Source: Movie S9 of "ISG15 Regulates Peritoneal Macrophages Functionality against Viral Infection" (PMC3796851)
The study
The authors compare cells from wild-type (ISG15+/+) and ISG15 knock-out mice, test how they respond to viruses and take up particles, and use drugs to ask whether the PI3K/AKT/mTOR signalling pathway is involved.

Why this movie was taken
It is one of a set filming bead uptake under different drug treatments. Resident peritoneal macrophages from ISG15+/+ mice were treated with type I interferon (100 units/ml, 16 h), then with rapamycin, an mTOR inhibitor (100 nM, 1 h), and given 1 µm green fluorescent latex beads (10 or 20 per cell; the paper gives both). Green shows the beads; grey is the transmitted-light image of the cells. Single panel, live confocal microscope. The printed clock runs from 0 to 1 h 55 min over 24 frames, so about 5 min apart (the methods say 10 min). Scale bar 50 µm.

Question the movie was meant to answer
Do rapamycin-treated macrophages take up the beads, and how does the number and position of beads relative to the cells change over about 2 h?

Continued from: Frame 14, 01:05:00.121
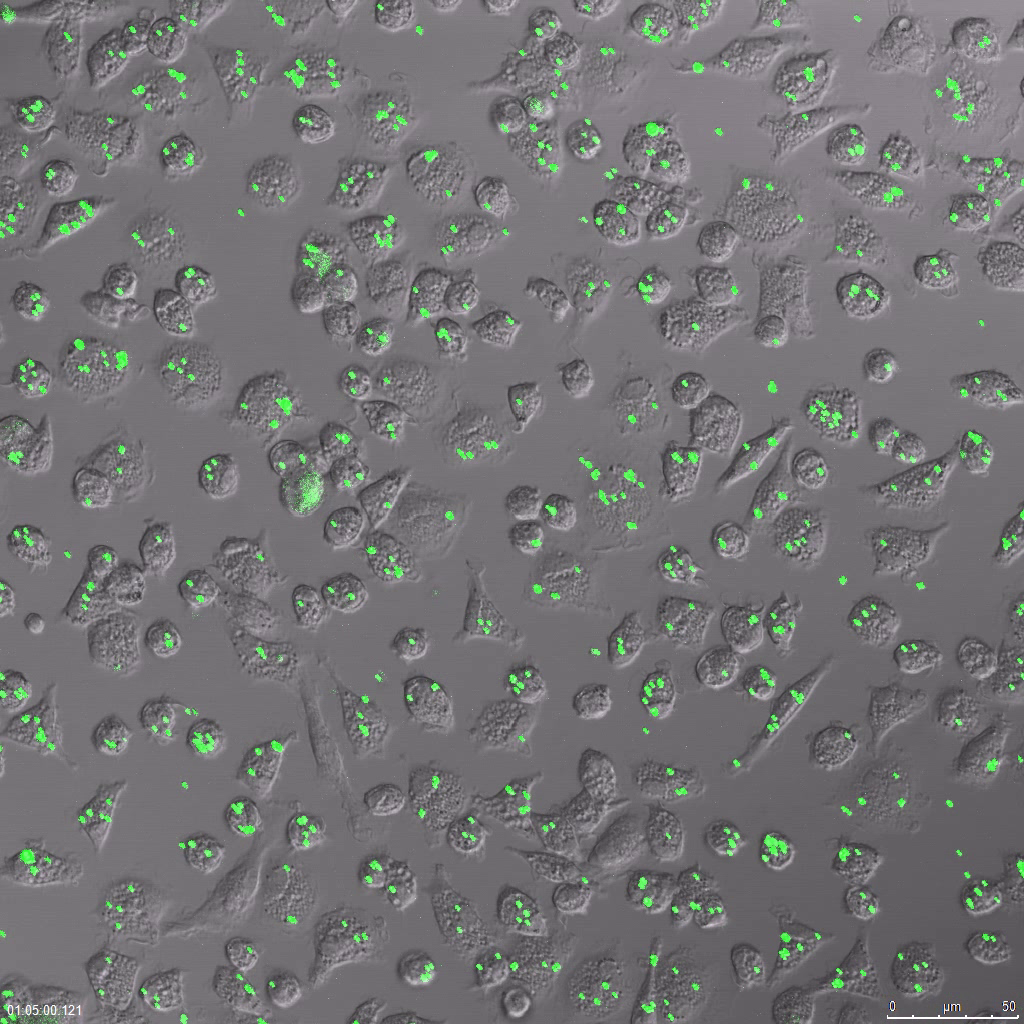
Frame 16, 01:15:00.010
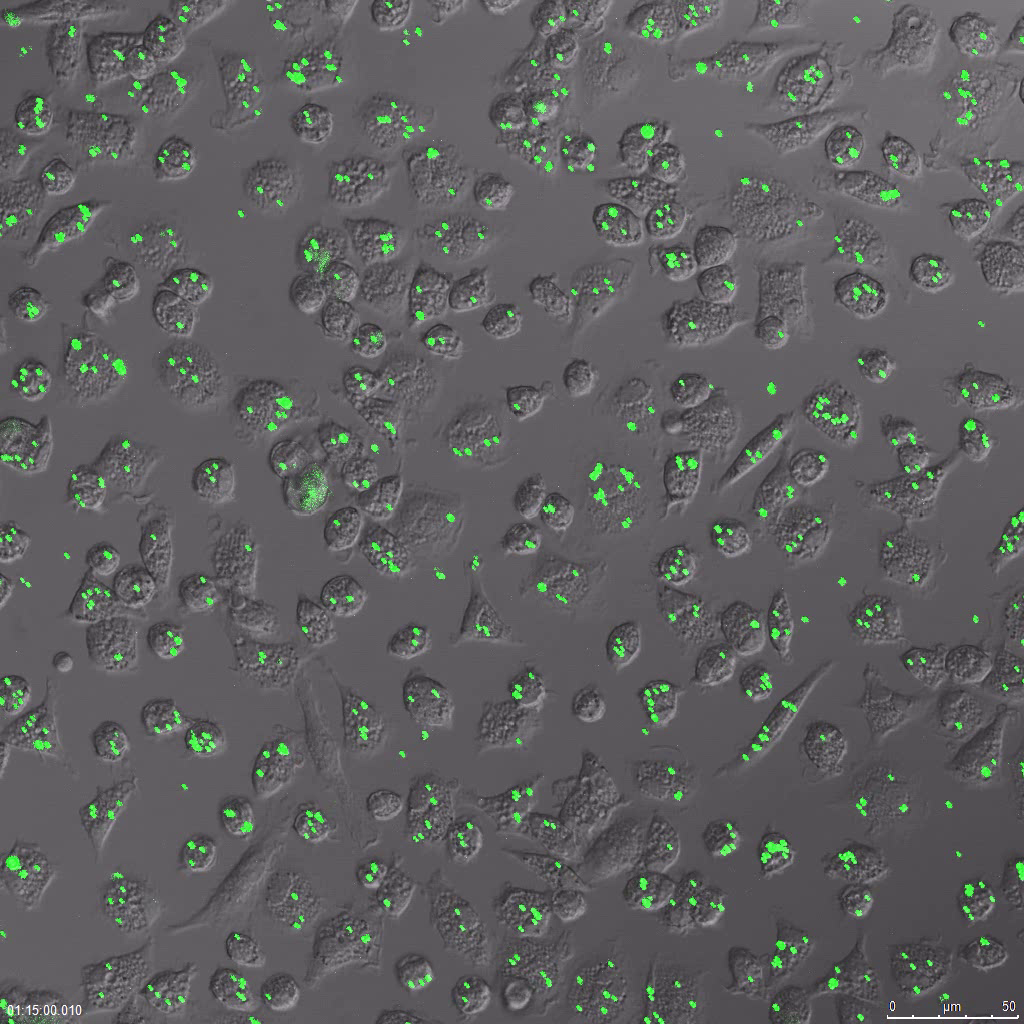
The rapamycin-treated macrophages are still collecting beads and consolidating those they hold. On one very flat, heavily loaded cell, a string of beads trailing outward along its thin margin draws up into a compact clump within five minutes, then barely moves. Actin-driven retrograde flow or retraction of the margin could produce that brief pull. On the long spindle cell, the gap closes from both sides: the body and its bead group advance about 5 µm down the tail, while the bead nearest the tail tip lies about 4 µm closer to the body, mostly in the last five minutes. If it is the same bead, its stall has ended, but much of the approach is the body moving.

A round cell crawls roughly 10 µm to join two others and brings its bead group along, so those beads are firmly held, whether bound or internalised.

New contacts continue: beads appear at the tip of a triangular cell's process, and a clump beside another round cell disappears as that cell gains beads, probably by capture. Other cells remain bare and one free clump has not moved, so loading stays uneven.

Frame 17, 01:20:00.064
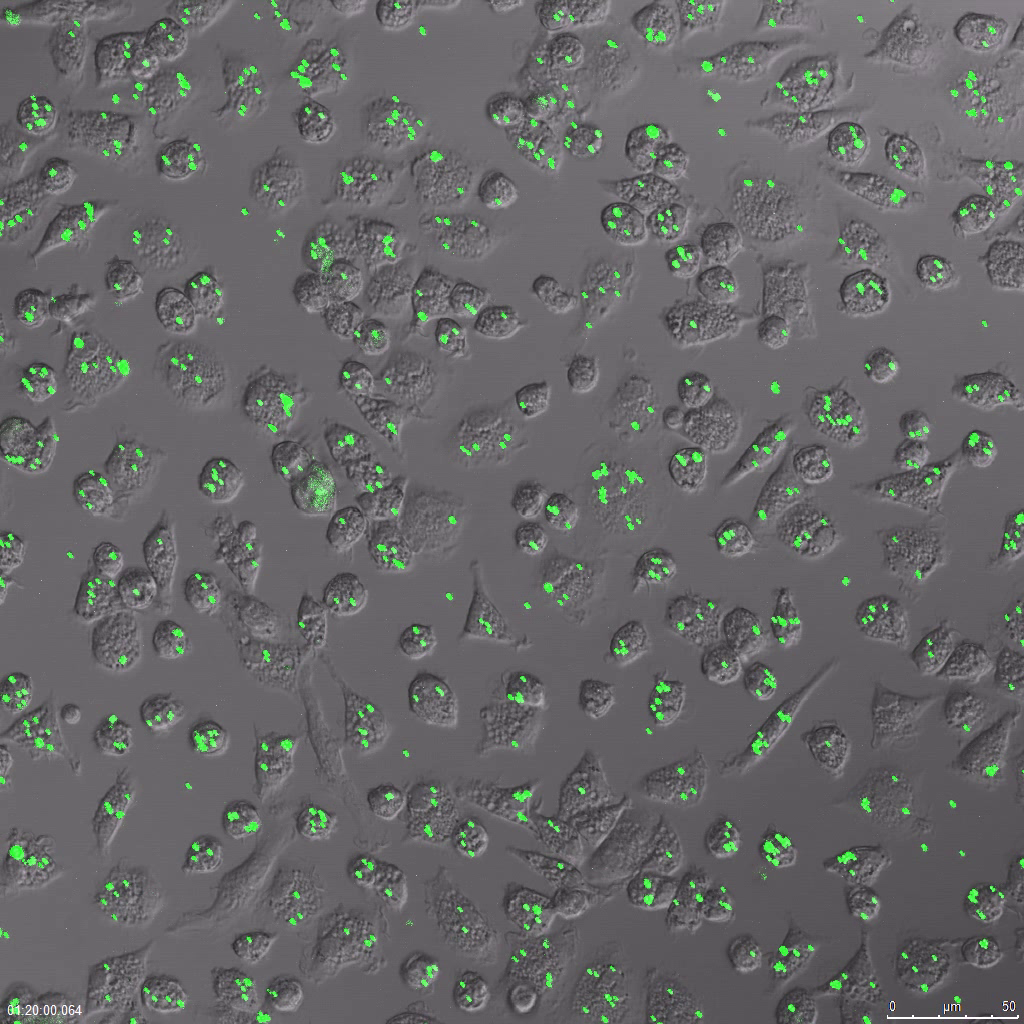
The macrophages keep loading beads at 80 minutes, and this interval separates firmly held beads from weak contacts. Just outside the lower left cluster of cells, a bare oval cell rounds and now carries a small clump, while another round cell gains a clump at its upper margin, still peripheral and so probably just bound.

A loaded cell near the centre moves about 10 µm and keeps its beads, and a neighbouring elongated cell draws in its tail and rounds up with its beads still within its outline. Such retention through actomyosin-driven shape change fits strong adhesion or enclosure, but cannot tell them apart.

By contrast, the beads at the triangular cell's process tip are gone, with no clear matching gain on its body, so that contact was probably transient rather than capture. A free clump below another round cell also vanishes without that cell gaining beads, showing that loss of free beads is not uptake. A new free clump in the upper field shows supply continues.

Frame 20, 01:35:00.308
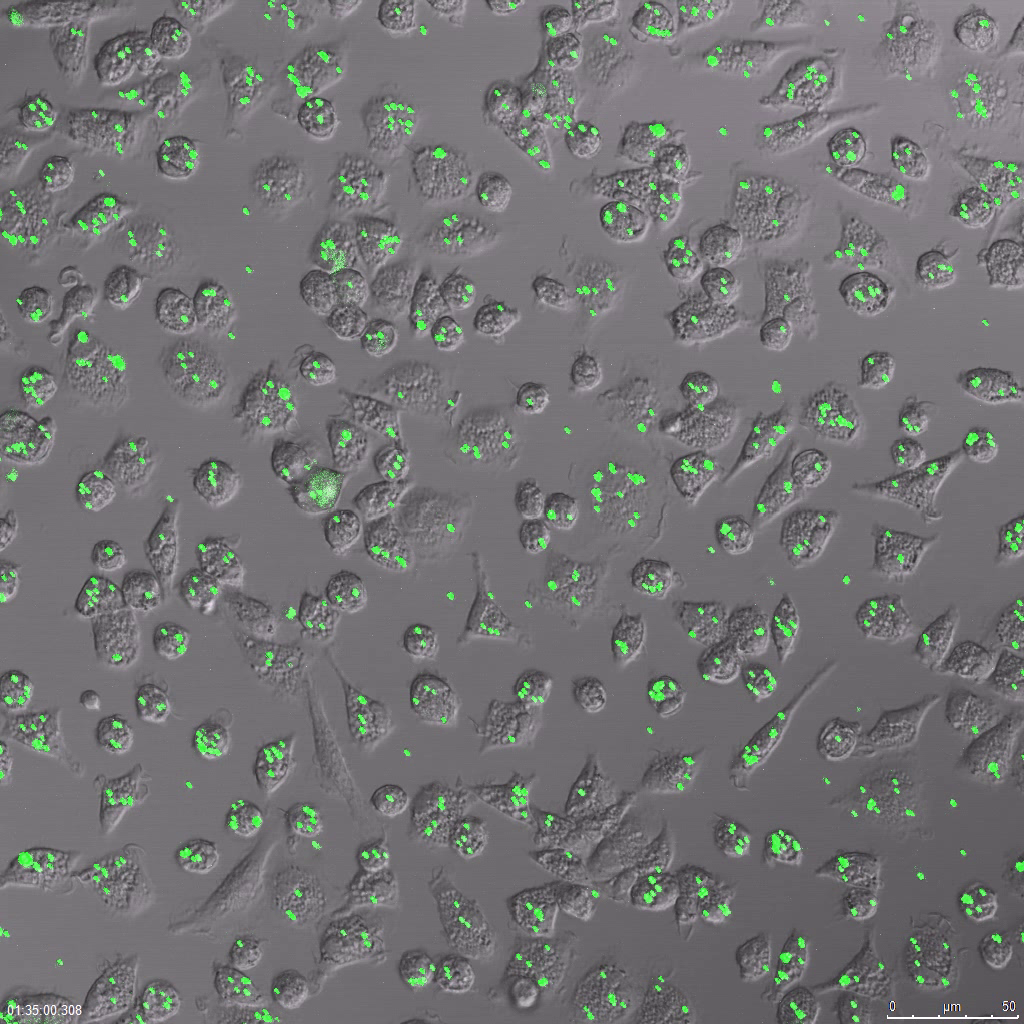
The rapamycin-treated macrophages now mainly carry and rearrange beads they already hold, with only modest new binding apparent. A round cell crawls about 15 µm away from its flat neighbour and keeps its beads, so those are firmly bound or enclosed. The loaded spindle cell near the upper left withdraws its trailing tail within five minutes, then becomes more compact with its beads still aboard, as actomyosin contraction would produce. The long spindle cell has probably reversed polarity: its body and beads now fill the end that was the tail, and a thin, bare process trails from the end that was broad. The body continues several micrometres in that direction, so the beads' place within the cell partly reflects body movement and cannot all be read as inward transport.

Beads do not always follow a reshaping cell. One bright, large clump stays at the margin of a flat cell throughout, perhaps because a clump is harder to enclose than a single bead. A thin cell nearby stretches and curls its process without gaining lasting beads.

New clumps appear beside loaded cells while one free clump has not moved, so contact still limits capture. Internalisation remains unresolved.

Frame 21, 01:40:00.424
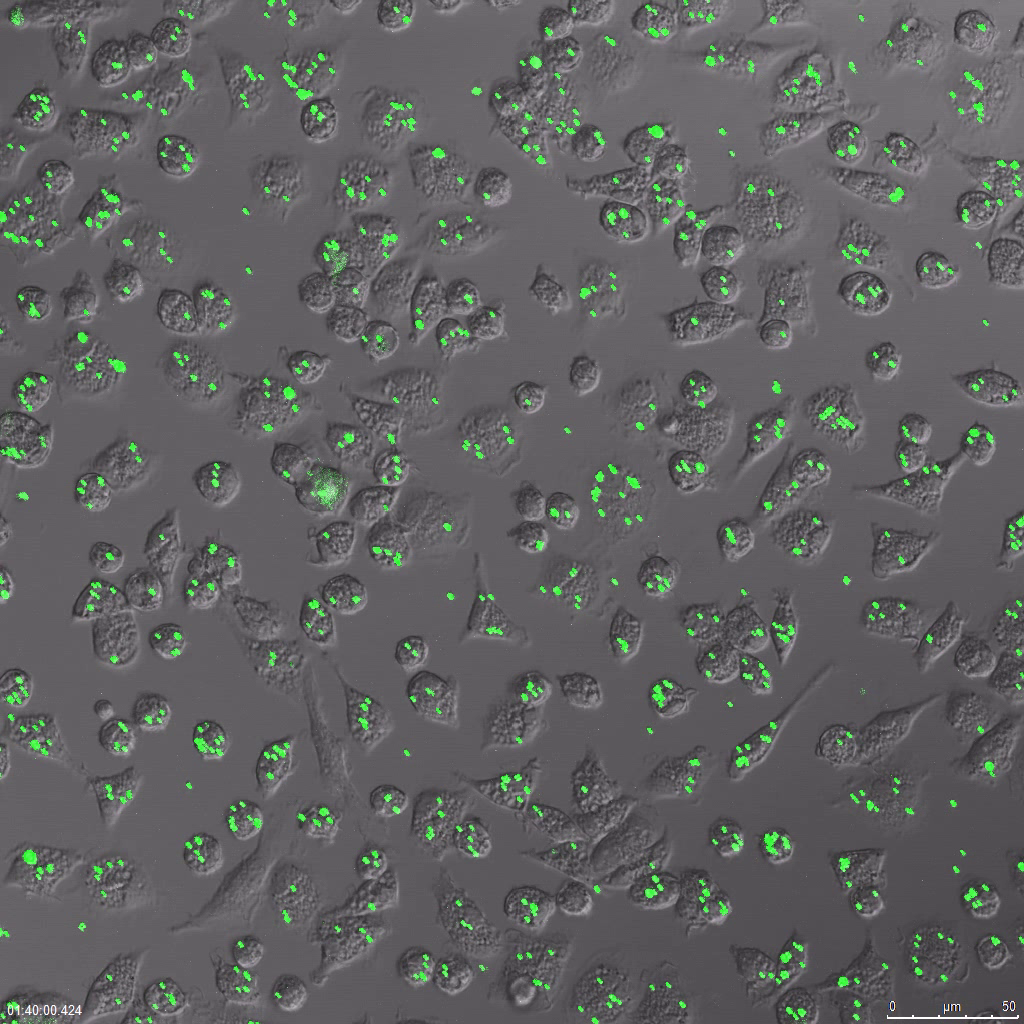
The rapamycin-treated macrophages still bind beads at 100 minutes, but gains remain small. A round cell in the lower centre goes from one bead to two groups, with no bead beside it five minutes earlier, so the new arrival probably settled from suspension. The triangular cell gains a second bead at the base of its process, and its flat neighbour gains one at its thin margin. A single free bead disappears from between these two, so it could account for only one gain.

Reshaping stays fast and does not depend on bead load. The curled process of the bare thin cell is drawn into a compact body within five minutes, probably by actomyosin contraction, while a bare round cell elongates and a heavily loaded one extends a short protrusion with its beads aboard. Another round cell's beads shift from its lower edge toward its middle, by inward transport or by the cell rolling.

A bright clump appears on the upper cell cluster and another lies free nearby, so supply continues. Internalisation is still unresolved.

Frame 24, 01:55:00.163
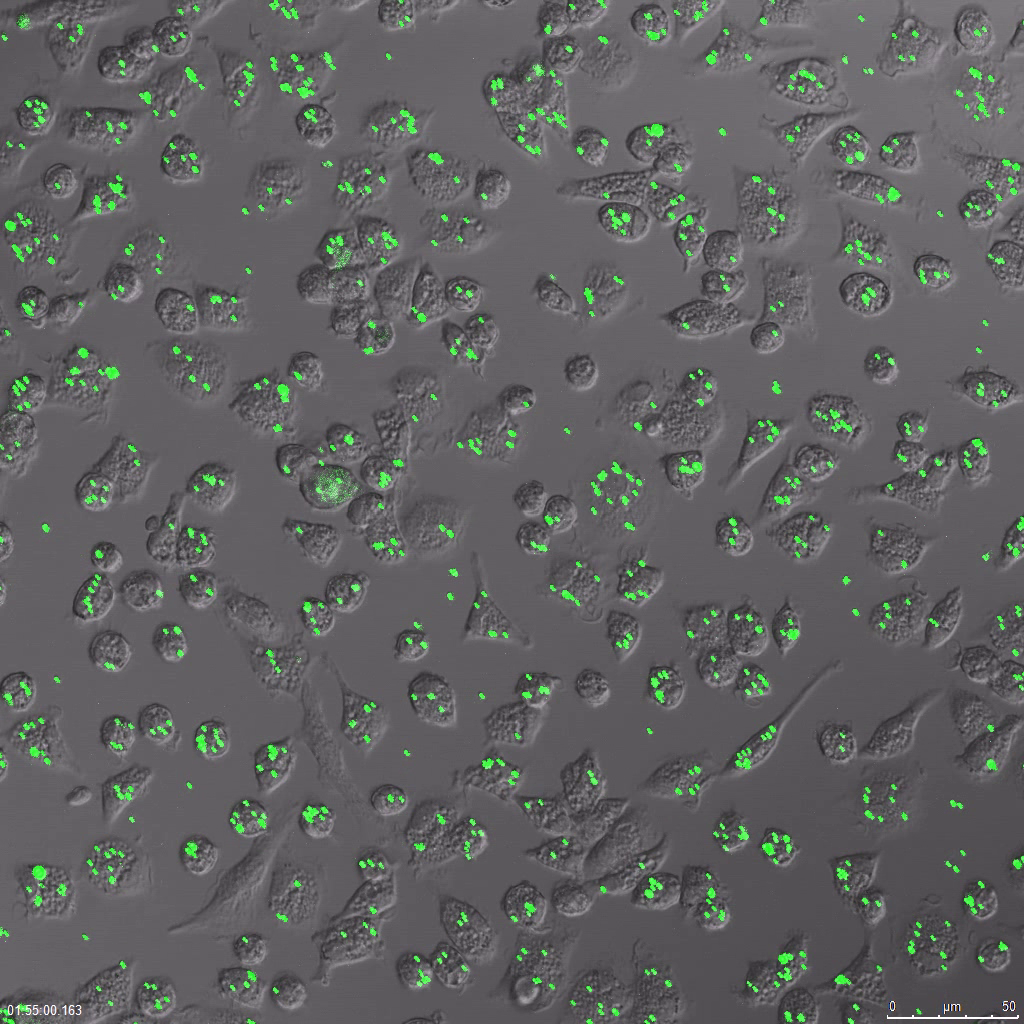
The rapamycin-treated macrophages end the movie still binding beads and remodelling around them. A broad, flat cell in the upper right gains several beads, some by 1:45. Among the left-hand cells, a loaded round cell flattens between 1:45 and 1:50 and keeps its beads as it spreads, so adhesion and actin-driven spreading continue. Below it, a cluster loosens, and a bead-bearing cell rounds away with its load. Elsewhere a bare round cell and an elongated one remain almost empty, and a large clump still sits at a flat cell's margin. Several single beads on bare substrate have not moved, so reach still limits capture.

Over 1 h 55 min, bead-carrying cells have become the clear majority and the visible bead signal has risen nearly fourfold. Roughly nine in ten beads overlap cells, about the same share as at the start, so cells have kept pace with the arriving beads. Binding, and probably engulfment, therefore do not require rapamycin-sensitive mTORC1 activity, though complete mTOR inhibition was not tested. Whether rapamycin slows or speeds uptake needs the untreated comparison, and internalisation needs depth or surface-bead labelling.

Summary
Resident peritoneal macrophages bind latex beads at the surface, and actin-driven protrusion, flow and contraction can then cover or carry them. Here the cells were primed with interferon and treated with rapamycin, which mainly blocks mTORC1. At clock zero many cells carried one to four beads and many carried none. By 0:30 loading was more widespread, and some edge clumps had come to lie within cell outlines. By 0:55 cells were also extending over beads, and at 1:05 a spreading cell took in a clump from just beyond its margin. By 1:20 most cells carried several beads and kept them while crawling, rounding or spreading. Visible bead signal rose nearly fourfold overall, at about half the early rate in the last hour. Bead gain does not slow in the companion wortmannin movie, so falling supply is an unlikely reason; crowded or out-of-focus beads may be undercounted, or binding sites may be filling. By 1:55 bead-carrying cells were the clear majority. Some beads on bare substrate stayed unclaimed, including one clump from start to finish, so contact probably limited capture.

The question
Largely yes for capture. Rapamycin-treated macrophages clearly accumulate beads: compare 0:00, 0:30, 0:55, 1:20 and 1:55. By eye, loads rise from none or a few to commonly five or more on well-loaded cells. Roughly nine in ten beads overlap cells from start to finish, about twice the share expected by chance. What changes is the number per cell and, for some beads, a shift from the margin to within the outline, although some clumps stay at margins.

The companion interferon movie without inhibitor shows a similar fourfold rise and similar overlap, so no large effect of rapamycin is apparent. With wortmannin, which blocks PI3K upstream, beads arrive but lie scattered over cells and gaps, and most stay in place between frames, whereas few do here. In other macrophages, wortmannin also cut internalisation of uncoated latex beads, by 59% (PMC2527561). Bead capture therefore does not need rapamycin-sensitive mTORC1, assuming the drug worked. One field per condition cannot exclude a modest effect, a single plane cannot separate internal from surface beads, and this movie says nothing about ISG15 without knock-out cells.

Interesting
First, the long spindle cell seems to reverse polarity. Its body lies at one end at 0:55, but by 1:20 it fills the former tail, leaving a thin process behind. From 0:55 to 1:55 the beads near its broad end shift about 20 µm with the body, and the lower group ends within about 5 µm of where the tail-tip bead had been. Beads ending in the body therefore partly reflect body movement. I am fairly confident; faster imaging with nuclear and actin labels would test it.

Second, a large elongated cell in the lower left stays almost bare while its neighbours load, despite its large area. It could be a non-macrophage, such as a fibroblast, or a poorly phagocytic macrophage. The low load is clear, its identity is a guess; F4/80 and scavenger-receptor staining would help.

Third, a small round cell at the lower edge of the field lies against a flat neighbour's margin from the first frame and barely moves. The flat cell spreads around it, so from about 1:15 it sits within that outline as a smooth, ring-like body, still there at 1:55. This could be engulfment of a dying cell or simple overlap. My confidence is low; z-stacks with membrane and annexin V labels would distinguish them.

